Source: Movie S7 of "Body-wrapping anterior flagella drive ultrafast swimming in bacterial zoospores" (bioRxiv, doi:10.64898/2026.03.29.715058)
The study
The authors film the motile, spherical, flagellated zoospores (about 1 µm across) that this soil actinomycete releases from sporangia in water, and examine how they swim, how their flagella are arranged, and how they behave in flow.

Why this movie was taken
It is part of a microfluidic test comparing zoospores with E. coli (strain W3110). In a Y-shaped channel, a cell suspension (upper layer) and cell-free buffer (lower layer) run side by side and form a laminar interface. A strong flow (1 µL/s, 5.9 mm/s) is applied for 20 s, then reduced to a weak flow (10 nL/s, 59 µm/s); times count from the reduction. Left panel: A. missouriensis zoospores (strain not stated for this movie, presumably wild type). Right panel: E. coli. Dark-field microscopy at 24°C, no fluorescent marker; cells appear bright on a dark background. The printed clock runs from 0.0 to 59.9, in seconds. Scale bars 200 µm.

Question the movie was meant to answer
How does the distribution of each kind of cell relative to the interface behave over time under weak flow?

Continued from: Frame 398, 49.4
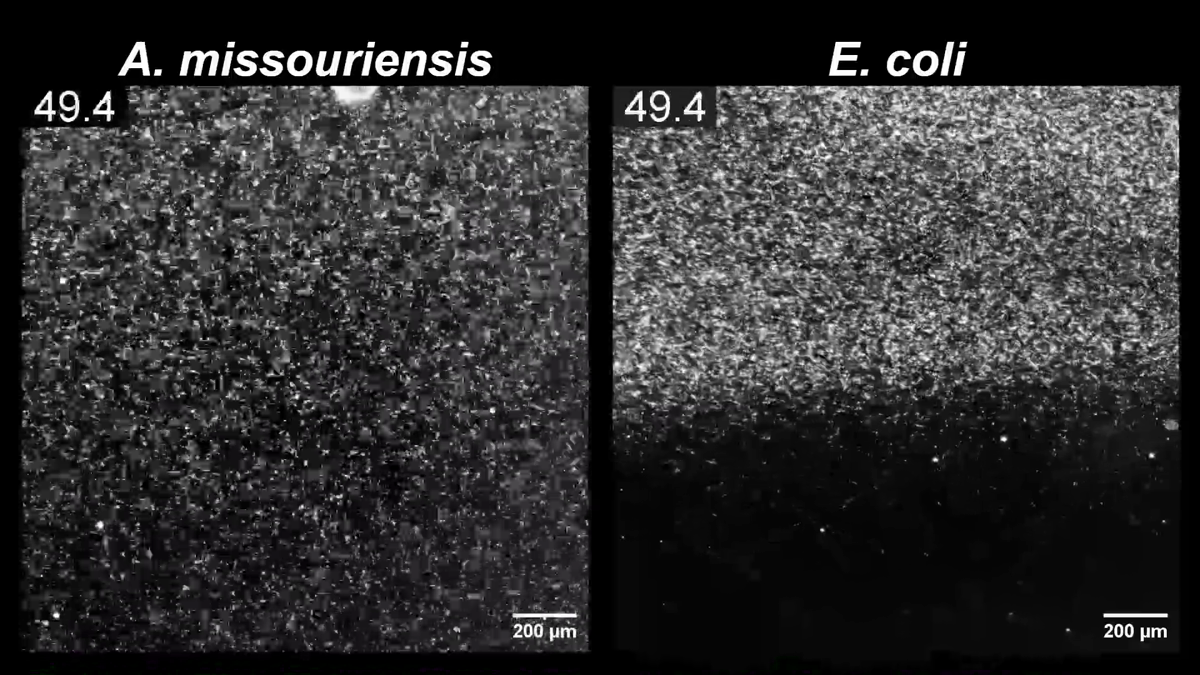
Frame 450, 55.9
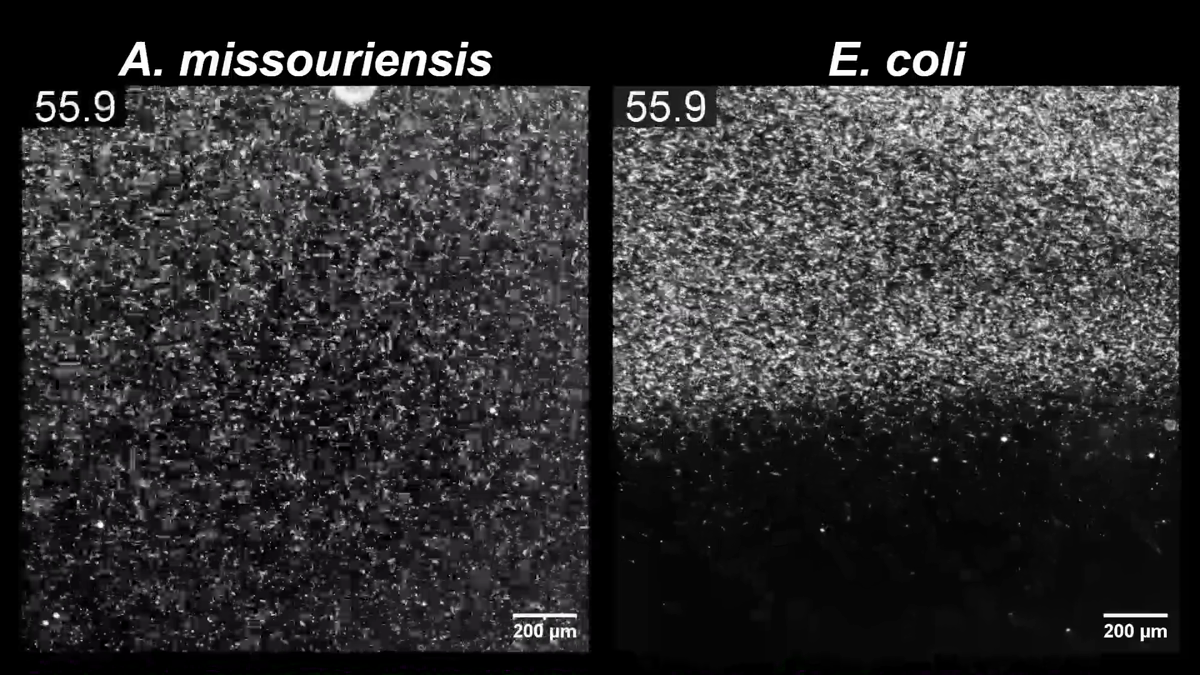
The two populations keep their contrasting distributions. Zoospores remain spread through both layers, the source layer still almost twice as bright as the far buffer. They gather in neither, and their smeared look at 55.9 s is again compression. E. coli's dense edge has moved on by another 20–25 µm and keeps its slant, while more single cells scatter through the buffer, a few beyond 500 µm from the original edge.

The lasting difference probably reflects how speed and persistence combine. Random spreading scales roughly with speed squared times the time a cell holds its direction, so cells several times faster can spread far more even if they turn about as often. E. coli's early widening, about 200 µm²/s, would spread cells about 150 µm in 56 s; zoospores filled a buffer 1,000 µm wide in much less. Crossing the layers does not require outswimming the flow, because the flow runs along the boundary; it mainly limits how long cells have to cross before being carried downstream. Zoospores could thus leave a slow stream within seconds, which would probably help dispersal.

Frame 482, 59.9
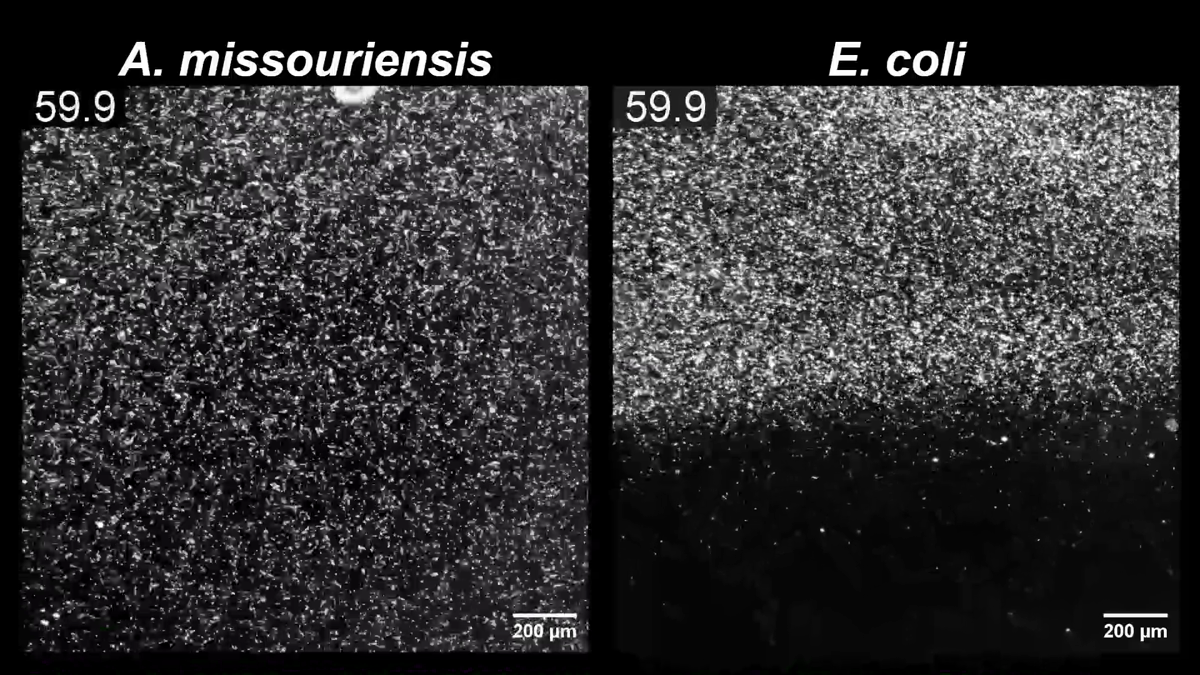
Little changes in these last seconds, so the movie ends with the zoospores spread through the whole view and E. coli still layered. As compression smearing clears by 59.9 s, zoospores reappear as dots and short dashes through both layers, with the source layer still nearly twice as bright as the far buffer. They have not been lost, nor have they gathered in the buffer or along the old boundary. E. coli keeps a dense layer whose edge has moved about 185 µm from its start on the upstream side and about 125 µm downstream. Beyond it cells thin out steeply, with single moving cells out to nearly 600 µm and most of the buffer almost empty.

Over the minute, zoospores thus erased a boundary that E. coli softened and carried slowly forward, and most of the zoospore transfer happened in the first 20 s. Fast, undirected swimming is probably enough to explain it. The movie cannot exclude a weak response to the buffer, and without non-swimming zoospores under the same flow, a contribution from the falling flow is unlikely but not formally ruled out. Nor does it show how the flagella produce such speed.

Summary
Actinoplanes zoospores and E. coli are carried by layered flow, so cells reach the neighbouring buffer in numbers only by swimming across the boundary or by the boundary itself moving. At 0.0 s both fill their own layer up to a sharp edge. By 1.9 s the leading zoospores lie 250–300 µm into the buffer, by 4.7 s they reach 600–650 µm, and by about 7 s they reach the far limit of view, about 1,000 µm. That front moves at about 130–150 µm/s, far too fast for diffusion. The source layer thins as the buffer fills. Most transfer is over by about 20 s, then it slows, and a broad gradient remains at 59.9 s, with the source layer nearly twice as bright as the far buffer.

E. coli stays layered. Until about 20 s its edge widens on both sides, to roughly 200–250 µm, as run-and-tumble swimming would do. After that it stops widening but advances, ending 125–185 µm from its start and furthest upstream. The dense layer drifts the same way at about 1–4 µm/s, so a sideways shift of the interface probably explains much of this. Single fringe cells scatter far more than diffusion allows, so E. coli is very probably swimming too. The difference between species probably reflects mainly the zoospores' greater speed.

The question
Zoospores spread from their layer through the buffer within about 7–8 s and approach, without reaching, an even distribution over the minute. E. coli keeps a dense layer and a mostly empty buffer, with a softened, slowly advancing edge and a sparse fringe that reaches nearly 600 µm. The movie answers this clearly: compare 0.0, 8.3, 28.1 and 59.9 s.

The cause is answered only partly. Rapid swimming is strongly supported for zoospores, but non-swimming controls are absent, the panels start in different flow states, and one example of each is shown. In the E. coli channel, the flow falls from about 170 to about 8 µm/s instead of holding at 59 µm/s. Zoospores do not gather in the buffer, so attraction is unnecessary, though a weak response cannot be excluded.

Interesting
1. Leading zoospores advance almost in proportion to time until they leave view. Some cells may hold direction for seconds, but in another movie of this study, dilute wild-type cells turn often, and the few that could be tracked lost direction within about 1 s. Confidence is low to moderate, since only the front was followed here. Tracking dilute cells at the same temperature, with the non-turning chemotaxis mutant alongside, would separate speed from persistence.

2. A zoospore excess remains in the source layer through 59.9 s. Slow or non-motile cells could cause it, as could simply too little time to mix, or incompletely mixed fluid arriving from upstream. I am sure of the excess, unsure of its cause. Stopping flow completely and tracking cells in each layer would separate these, with de-flagellated or paralysed zoospores as the control.

3. Some bright points stay put in the zoospore channel, including in the buffer, from 0.0 s onward despite the preceding strong flow. They may be zoospores attached to the walls; pili are a candidate from other work. Confidence is low, because debris would look similar and the E. coli channel has some too. Viability staining, wall-focused imaging and comparison with a pilus mutant would test this.

